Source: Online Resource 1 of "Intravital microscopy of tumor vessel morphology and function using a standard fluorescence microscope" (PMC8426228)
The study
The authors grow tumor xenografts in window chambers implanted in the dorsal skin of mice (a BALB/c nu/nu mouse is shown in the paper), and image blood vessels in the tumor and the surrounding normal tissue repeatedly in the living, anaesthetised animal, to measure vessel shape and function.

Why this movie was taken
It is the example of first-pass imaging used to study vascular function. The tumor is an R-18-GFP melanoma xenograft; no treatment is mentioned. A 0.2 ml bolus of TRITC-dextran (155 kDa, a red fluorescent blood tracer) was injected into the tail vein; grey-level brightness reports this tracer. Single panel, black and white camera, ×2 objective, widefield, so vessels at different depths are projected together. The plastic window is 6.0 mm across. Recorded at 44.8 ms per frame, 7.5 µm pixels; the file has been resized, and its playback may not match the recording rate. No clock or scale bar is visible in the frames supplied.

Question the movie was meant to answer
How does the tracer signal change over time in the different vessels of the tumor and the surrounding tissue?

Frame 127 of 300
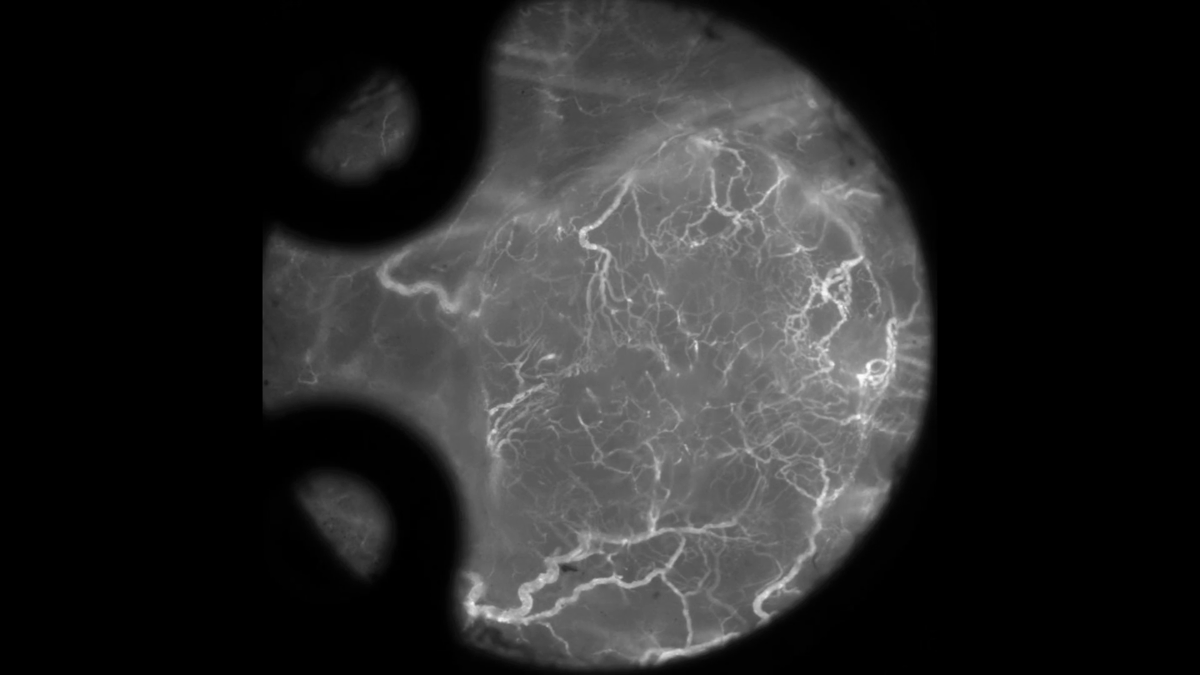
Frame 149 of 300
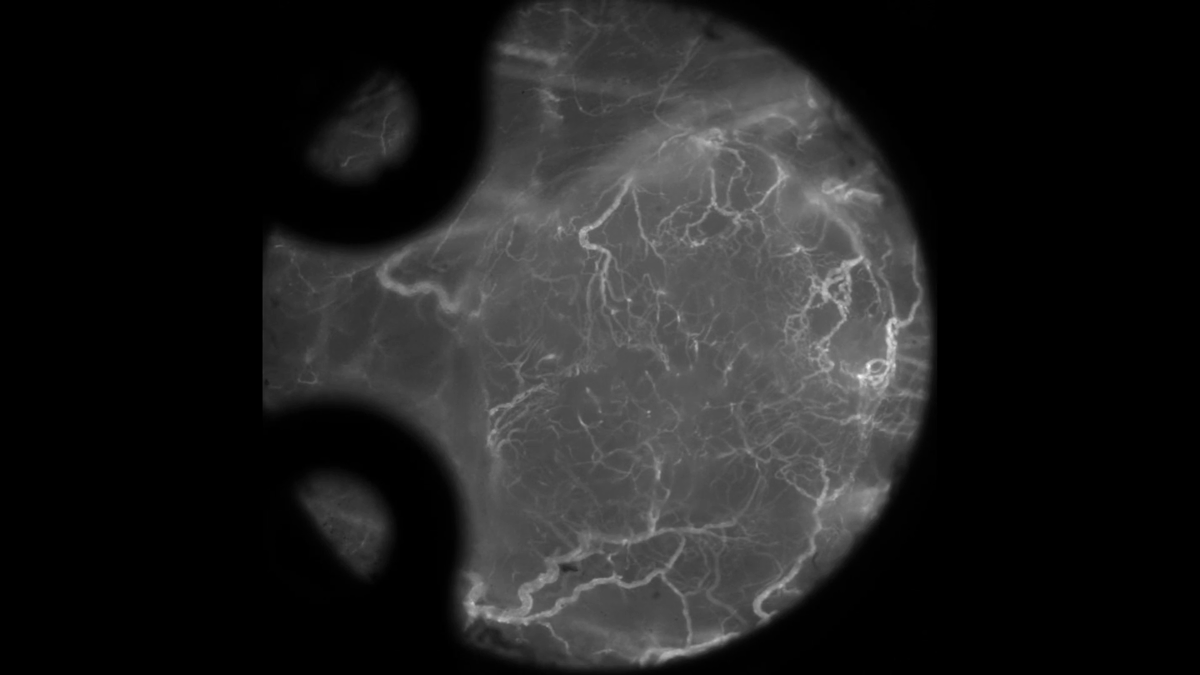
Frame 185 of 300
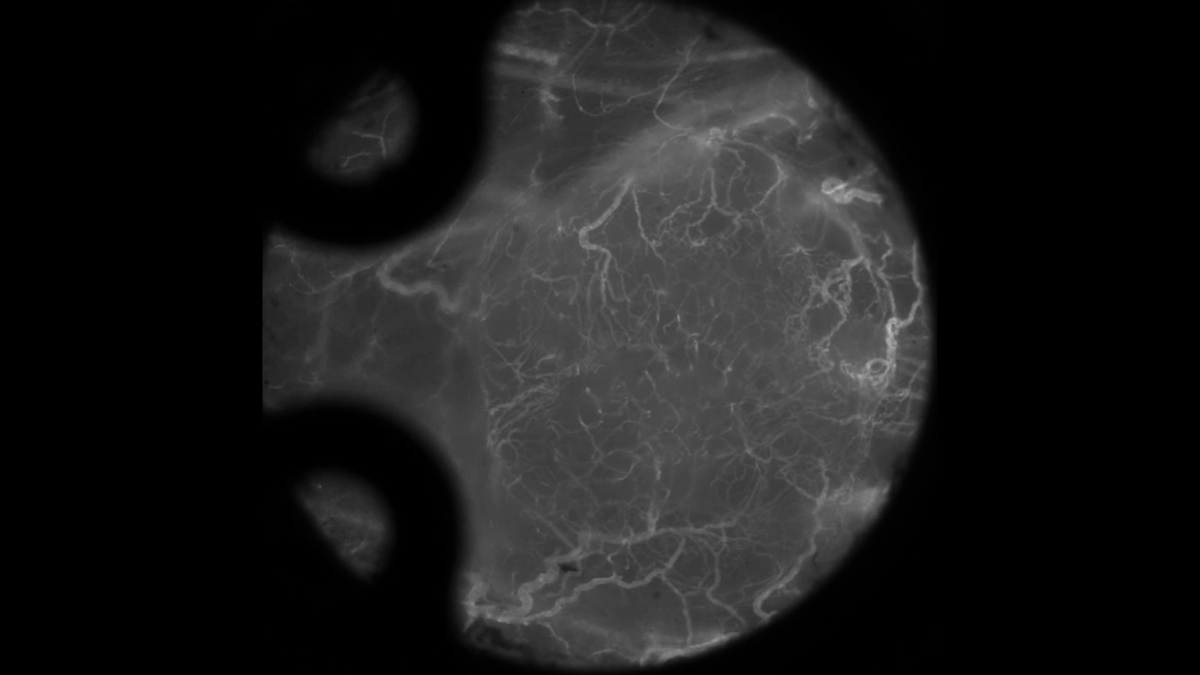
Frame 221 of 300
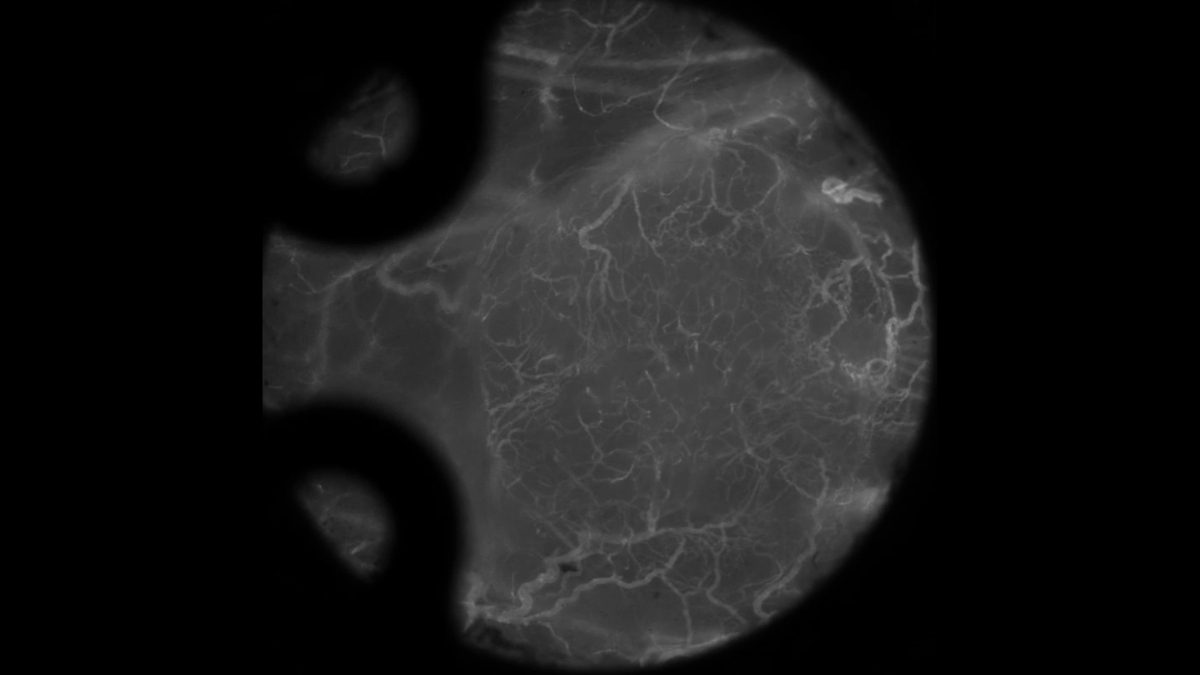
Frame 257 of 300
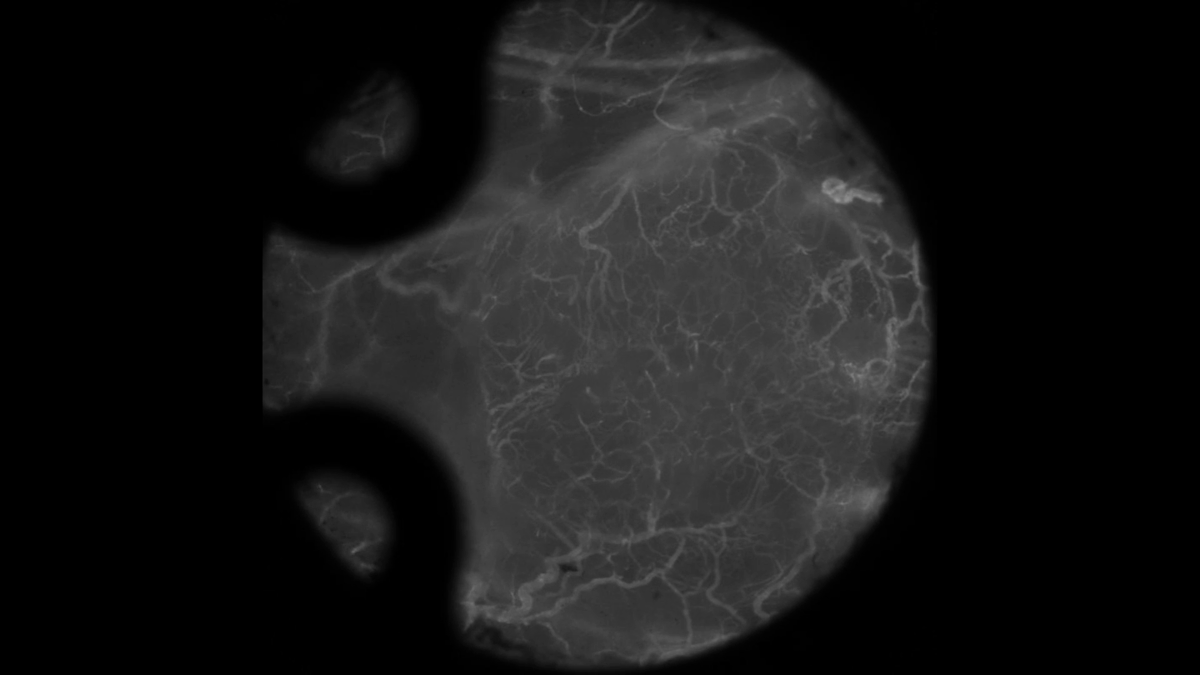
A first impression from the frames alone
A compact remnant of the bolus creeps through one thin vessel seconds after the surrounding vessels have cleared. Seen: one end of the curved vessel brightens by about frames 185-202, the bright stretch shifts along it through frames 211-243, and the first end dims by frame 257. The notes put this at about 0.1-0.2 mm/s. The moving stretch stays fairly compact despite its long delay. Known: branching and velocity profiles usually spread a bolus. Inference: this vessel may be a long path with few junctions, or a bridge between two territories with almost equal pressures at its ends, so flow nearly stalls. Such a bridge could stop or reverse.

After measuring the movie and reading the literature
One thin tumor vessel fills six seconds late
In one mouse tumor, whose vessels mostly fill with injected dye about one second after the feeding artery, one thin vessel gets its dye six to nine seconds late as a short slug creeping at about 0.2 mm/s.

This is one vessel, one bolus and one movie. Whether the flow is stable, stalls or reverses needs repeated boluses and red-cell tracking, which do not exist here.

Most vessels in this melanoma fill about one second after the feeding artery. One thin curved vessel does not. Its dye comes as a short slug 6.3-9.0 s after the arterial peak. Peak time rises along about 0.5 mm, from frame 194 to 255, with a bump of 7.5 grey levels against noise of 0.12; six of six lines beside it show only 0.24-0.57. Overall speed is about 0.2 mm/s; the paper's example venule runs at 1.9 mm/s. Drift and saturation are negligible. Creeping is not unique: 5 of 34 late patches have ordered peak times, but the other four cover 0.14 mm or less.

'Remnant' is probably the wrong word. During the main pass 7 of 9 downstream positions show no vessel signal, so this looks like a late first arrival. Against that, the line brightens gradually before the front.

Did flow speed up? Upstream, the leading edge moves at 0.10-0.14 mm/s and the trailing edge at 0.27-0.54. Noise resampling keeps the difference, and 0 of 180 steady simulations reproduced it. But real overlap is worst exactly there, the cleaner downstream half shows no change, 7 of 8 neighbouring segments also have unequal edge lags (mostly in the opposite direction), and a steady model misfits beyond every late control at only 2 of 16 positions. None of the other four ordered patches speeds up. I put it at 45%.

The cause is untested. The left end meets or crosses an early-filling arteriole, which projection cannot resolve. In Fig. 3a, apparently the same tumor seen by red-cell absorption, neighbouring branches are dark but this vessel is not clearly visible. Low red-cell content is possible; the image is too coarse to decide.

The paper does not describe the vessel in the passages read. Its map scale stops at 3 s and shows only stubs of about 1 s here. The group's peak-frame rule, applied to raw pixels, returns 0.5-1.4 s at 13 of 13 positions, because early haze outweighs the later slug.

Slow and unsteady tumor vessels are well known (PMC7793090; PMC2033835), and models predict unstable bridges (PMC9270315). What is left as new is a single worked example, and a caution, shown for one vessel, that a peak-time map can miss a very slow one.

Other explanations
1. Steady flow through a long, slow, little-branched path: about 50%. For: convolution fits most positions, downstream edges agree. Against: upstream edge speeds, narrow slug.
2. Overlapping vessels filling in turn: about 5% for the whole slug. Against: continuous front, nothing 11 px away. It does contaminate arc 8-28, the very stretch on which the speeding-up claim rests.
3. Recirculated tracer: below 3%. The artery is flat or falling through frames 180-250.
4. Red-cell-poor plasma segment: about 10% as the cause of the brightness. For: in a transillumination image of apparently the same tumor (Fig. 3a, matched by eye), similar nearby branches are dark with red cells but this vessel is not clearly seen. Against: no tracer on most of it during the main pass; the image is coarse (roughly 32 um per pixel) and of unknown timing. Low red-cell content and late arrival can both hold.
5. Leak or lymph drainage: about 3%. Signal falls within about 2 s and stays on a thin line.
6. Drift, saturation, repeated frames, display scaling: below 2%.

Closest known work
Nearest opened: PMC7793090 (passages), a review: unstable flow and transient stasis in window-chamber tumors, total stasis below 5%, red-cell flux fluctuating 2-3 cycles per hour. Same: slow, unsteady tumor microvessel flow. Differs: minutes not seconds, no dye slug followed. The primary papers it cites were not opened.
PMC3386940 and PMC5363551 (passages): same lab and assay with R-18 tumors; supply time by peak frame, velocities in arterioles and venules only.
PMC2033835 (passages): laser Doppler; over half of tumor microregions change red-cell flux at least twofold in 1 h. Regional.
PMC9270315 (passages): model in which a redundant bridge can carry no flow or oscillate. Theory only.
PMC11249390: abstract only; capillary stalling and transit time in inflamed brain.
Left as new: one worked example of a 6-9 s late slug in a single tumor vessel that a peak-time rule would miss.

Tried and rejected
First convolution test with the raw artery trace gave misfits up to 8.5; withdrawn, as the raw trace contains haze, and background subtraction cut them to about 1.9. Neighbour steadiness test (8 segments) inconclusive: wandering paths, negative lags; my earlier statement that neighbours look steady is withdrawn. 'Remnant left after clearance' rejected in favor of late first filling, with the caveat of gradual brightening before the front. Recirculation, drift and sequential filling rejected for the slug as a whole. Reversal looked for, not seen. Searches in checks did not find Dewhirst 1996 or a direct match.

